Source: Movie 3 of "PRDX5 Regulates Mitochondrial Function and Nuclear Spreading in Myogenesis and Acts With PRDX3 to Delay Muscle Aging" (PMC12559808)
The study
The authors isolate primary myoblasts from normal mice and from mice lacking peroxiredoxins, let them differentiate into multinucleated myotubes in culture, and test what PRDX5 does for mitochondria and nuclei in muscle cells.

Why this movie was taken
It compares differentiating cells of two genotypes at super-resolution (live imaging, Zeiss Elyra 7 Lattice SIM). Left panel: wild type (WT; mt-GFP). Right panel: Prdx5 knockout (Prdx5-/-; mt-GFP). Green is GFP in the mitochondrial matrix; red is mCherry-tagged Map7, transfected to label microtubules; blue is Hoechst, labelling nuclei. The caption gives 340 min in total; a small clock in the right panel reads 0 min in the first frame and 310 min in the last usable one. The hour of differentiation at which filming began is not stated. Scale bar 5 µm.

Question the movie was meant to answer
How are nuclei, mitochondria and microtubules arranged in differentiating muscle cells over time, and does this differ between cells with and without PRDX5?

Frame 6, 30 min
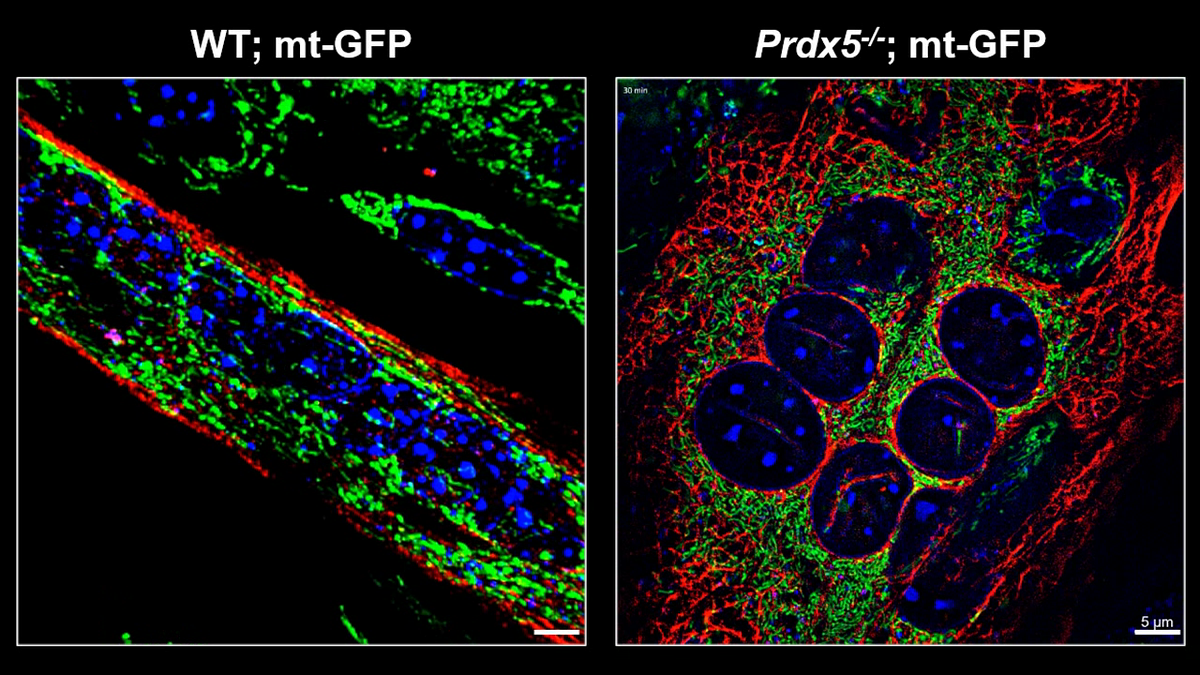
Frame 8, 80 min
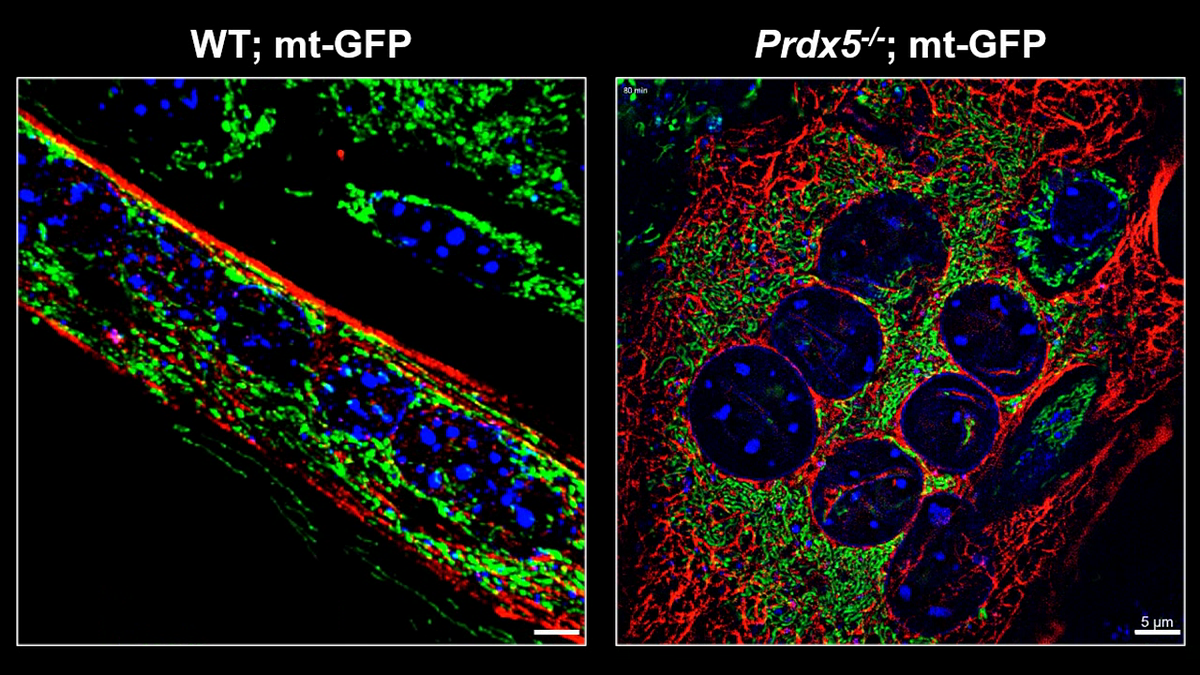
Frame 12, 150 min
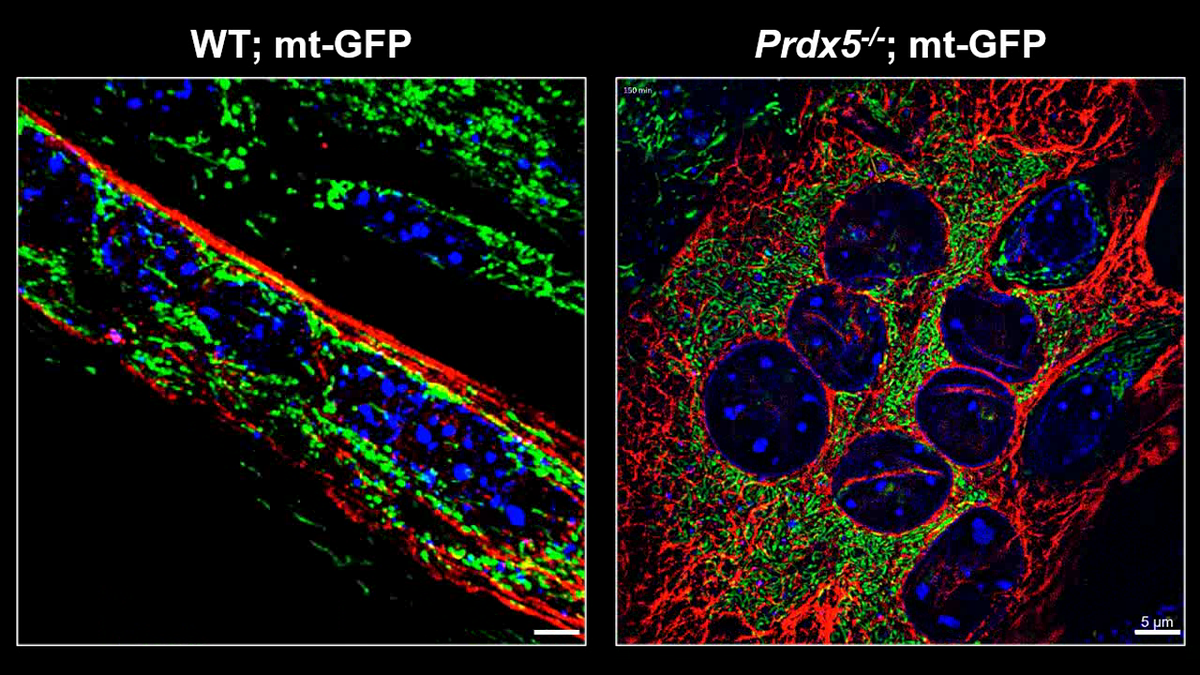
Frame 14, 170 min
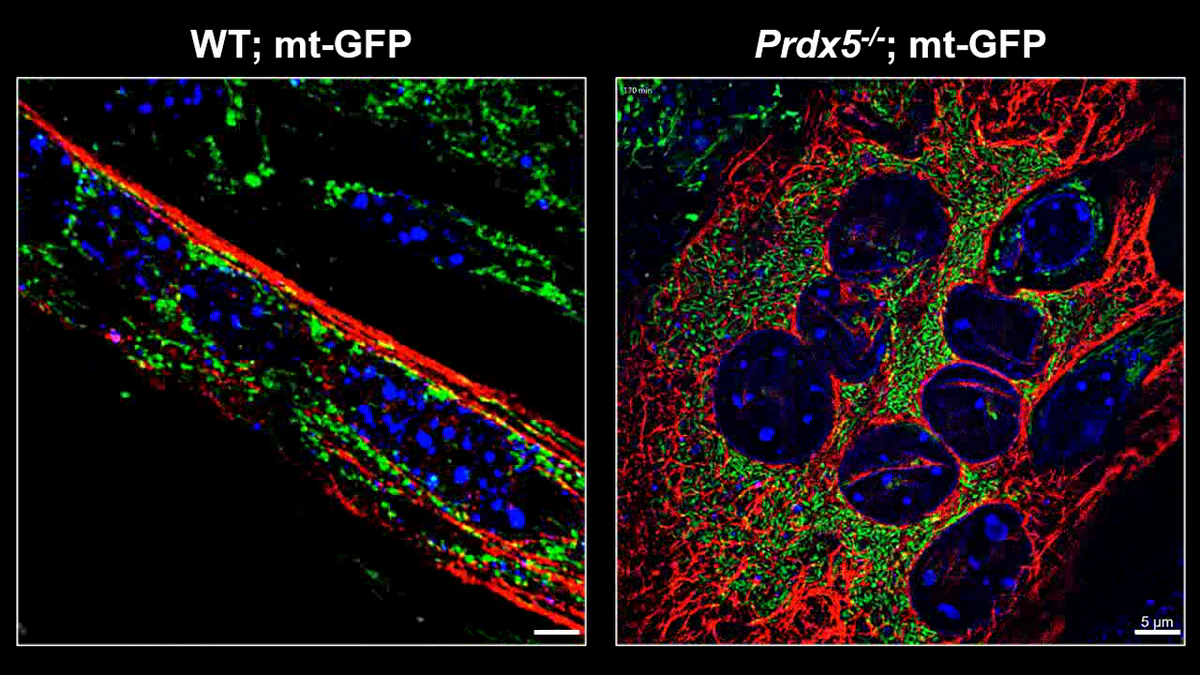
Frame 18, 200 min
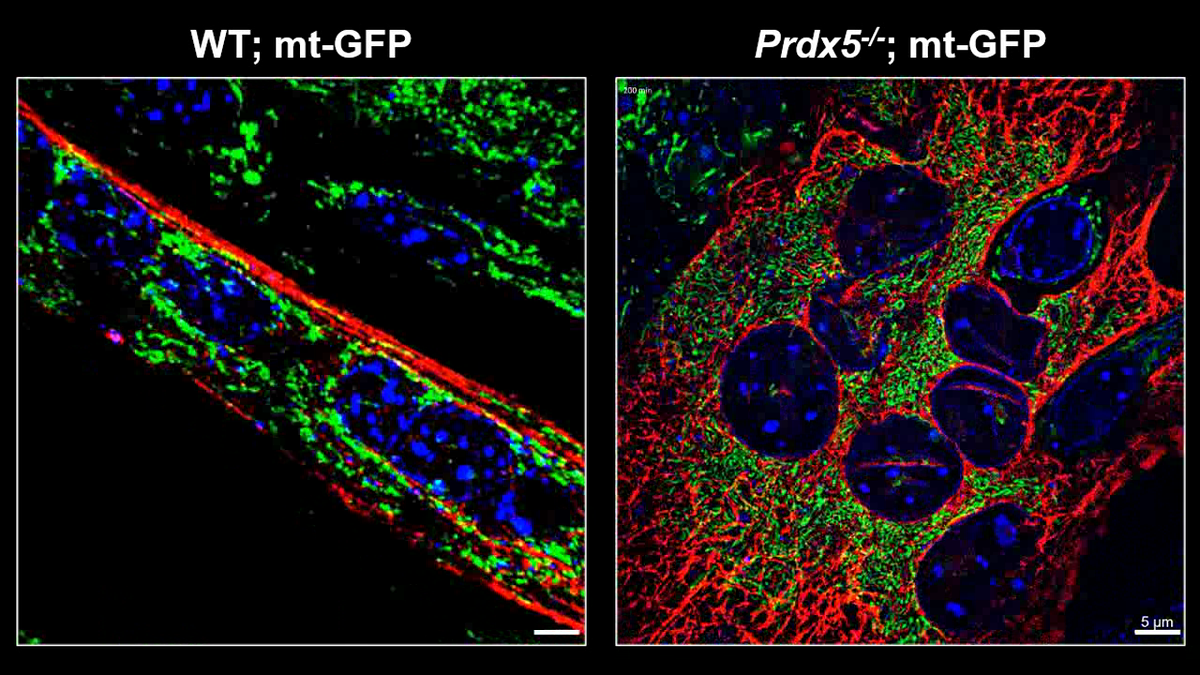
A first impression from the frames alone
Map7-positive lines cross several nuclei, often about one per nucleus, and some persist for hours. Frames: at 30 min several nuclear profiles are each crossed by a long, thin Map7 line, some with mt-GFP alongside. One stays with its nucleus from about 80 min to the end. It bends, straightens and tilts but keeps its place as the nucleus drifts. The neighbouring arc lasts almost as long. Established: individual dynamic microtubules usually turn over in minutes, and nuclear envelopes can form grooves and tunnels that hold cytoskeleton and organelles. Inference: these may be stable microtubule bundles seated in envelope folds, with mitochondria drawn in. This would place mitochondria, the source of the peroxide PRDX5 removes, very close to chromatin. The wild-type nuclei are too crowded and differently oriented to show whether this is genotype-specific.

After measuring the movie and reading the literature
A long-lasting fold in a muscle-cell nucleus
In one living knockout muscle cell, one nucleus has what is probably a fold in its envelope, marked by microtubule label and some mitochondria, that keeps its place for over two and a half hours as the nucleus drifts and turns.

The tests that would settle this finding cannot be run: there is no z-stack, envelope marker, tubulin turnover measurement or stage-matched wild type. What follows rests on one cell, and mainly on one nucleus.

Long Map7-positive lines cross several nuclei of this Prdx5 knockout syncytium. By eye, 4 of about 7 profiles show one at 30 min. In the lower-central nucleus a ridge of about 9-12 um is found in 11 of 11 distinct images, far brighter than its surroundings. The gaps between images are about 20-50 min.

In that nucleus the line belongs to the nucleus. Followed against its chromocentres, it stays within about a third of a micrometre of one place in 7 of 7 images from 150 to 310 min, while the nucleus drifts. Its changing tilt is mostly the nucleus turning. Earlier it straightened from an L shape as the nucleus changed shape.

The Hoechst channel favours a fold over filaments lying above the nucleus. Two bright rims flank the line with a dip between them, like two facing nuclear edges. This holds in 7 of 10 images of the lower-central nucleus, and beats every displaced copy of the path in 3 of 4, failing at the last time. The neighbour passes in 3 of 5 traces, and the other nuclei in only 2 of 8, several of them badly traced. Cytoplasmic filaments as a group show the reverse, though the highest of 61 exceeded most of the positive values. Simulated compression did not create such rims. I therefore call a fold likely in one nucleus, fairly likely in its neighbour, and open in the rest.

Mitochondrial signal covers 11-38% of the line against 0-6% beside it. The simplest account is an envelope fold lined by the Map7 coat that rims these nuclei; muscle nuclei organise microtubules at their surface (search openings). A lasting fold is not evidence for lasting microtubules, which could be replaced between images.

Nothing ties the fold to PRDX5. One clear wild-type nucleus lacks a line, and the only other Map7 movie shows none, PRDX5-depleted nuclei included. Map7 overexpression and light stress are untested causes.

The paper does not mention it in the text searched, Figures 3 and 5 or the supplement legends. Folds with microtubules in their core are long known, including in muscle. What is left as new is a live record of one such probable fold keeping its place for 160 min.

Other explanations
1. Microtubules above or below a smooth nucleus: about 12% for A, up to 40% for faint lines in C and D. For: no z data, failed rim tests. Against in A: paired rims and fixed place among chromocentres; an overlay predicts no chromatin dip.
2. Long-lived stable microtubule bundle making or holding the fold (a version of the main explanation): about 20%. For: Map7 is reported to stabilise microtubules (abstract); differentiated myotubes have highly stable microtubules (abstract). Against: no turnover data; B's upper arc keeps a Hoechst double line by eye at frame 28 where red is weak.
3. Bundle inside the nucleoplasm: about 3%. Against: mt-GFP on the line, rim-like borders.
4. Colour bleed, ringing or compression: about 5% for A. Against: simulation and 61 cytoplasmic filaments as a group; the +29 maximum speaks for some contribution.
5. Map7 overexpression or light/Hoechst stress as the cause of folding: about 20%, compatible with the main explanation, untested.
6. PRDX5 loss as the cause: untested. WT shows no long line, but only one isolated WT nucleus is clear, at frame 30; siPrdx5 in Movie 5 shows none, which speaks against it weakly.

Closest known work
Nearest opened: PMC9243388 (passages), a review of nuclear folds and nucleoplasmic reticulum. Same: double-membrane invaginations with a cytoplasmic core that can hold microtubules, reported in mouse skeletal muscle cells; striated-muscle nuclei keep folds after isolation; its reference list includes HeLa nuclear tubules with mitochondrial involvement. Left as new: a live record in 1 nucleus of a Prdx5 knockout syncytium of a Map7-lined probable fold keeping its place among chromocentres for 160 min.
PMC12174318 (passages): microtubule-dependent envelope invaginations, including longitudinal ones, in mouse fibroblasts. Differs: DNA damage, lamin stain in fixed cells.
PMC12393485 (passages, a check, preprint): stable microtubules traversing the lamina in paclitaxel-treated keratinocytes. Differs: drug-induced.
PMC12611788 (passages): microtubule cage damaging lamin-deficient cardiomyocyte nuclei. Differs: no lines of this kind in the passages read.
Not opened, search openings only: PMC12863304, PMC5640514, PMC8523159; the last two report microtubule organisation at the muscle nuclear envelope.

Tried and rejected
Smoothed segmentation merged neighbouring nuclei. Longest-ridge detection caught the nuclear rim in some images of B, C, E and F, so lengths are given for A only. Traces of C, D and E partly strayed (C at frame 6 came out 27 um long); 6 of 8 were negative for paired rims. Rim test on the mitochondrial rod in B inconclusive. WT panel too crowded to serve as a control. Clock digits unreadable at video resolution; supplied times used. Displaced copies of short paths in B sometimes crossed the nuclear rim, which makes that control severe (inference).

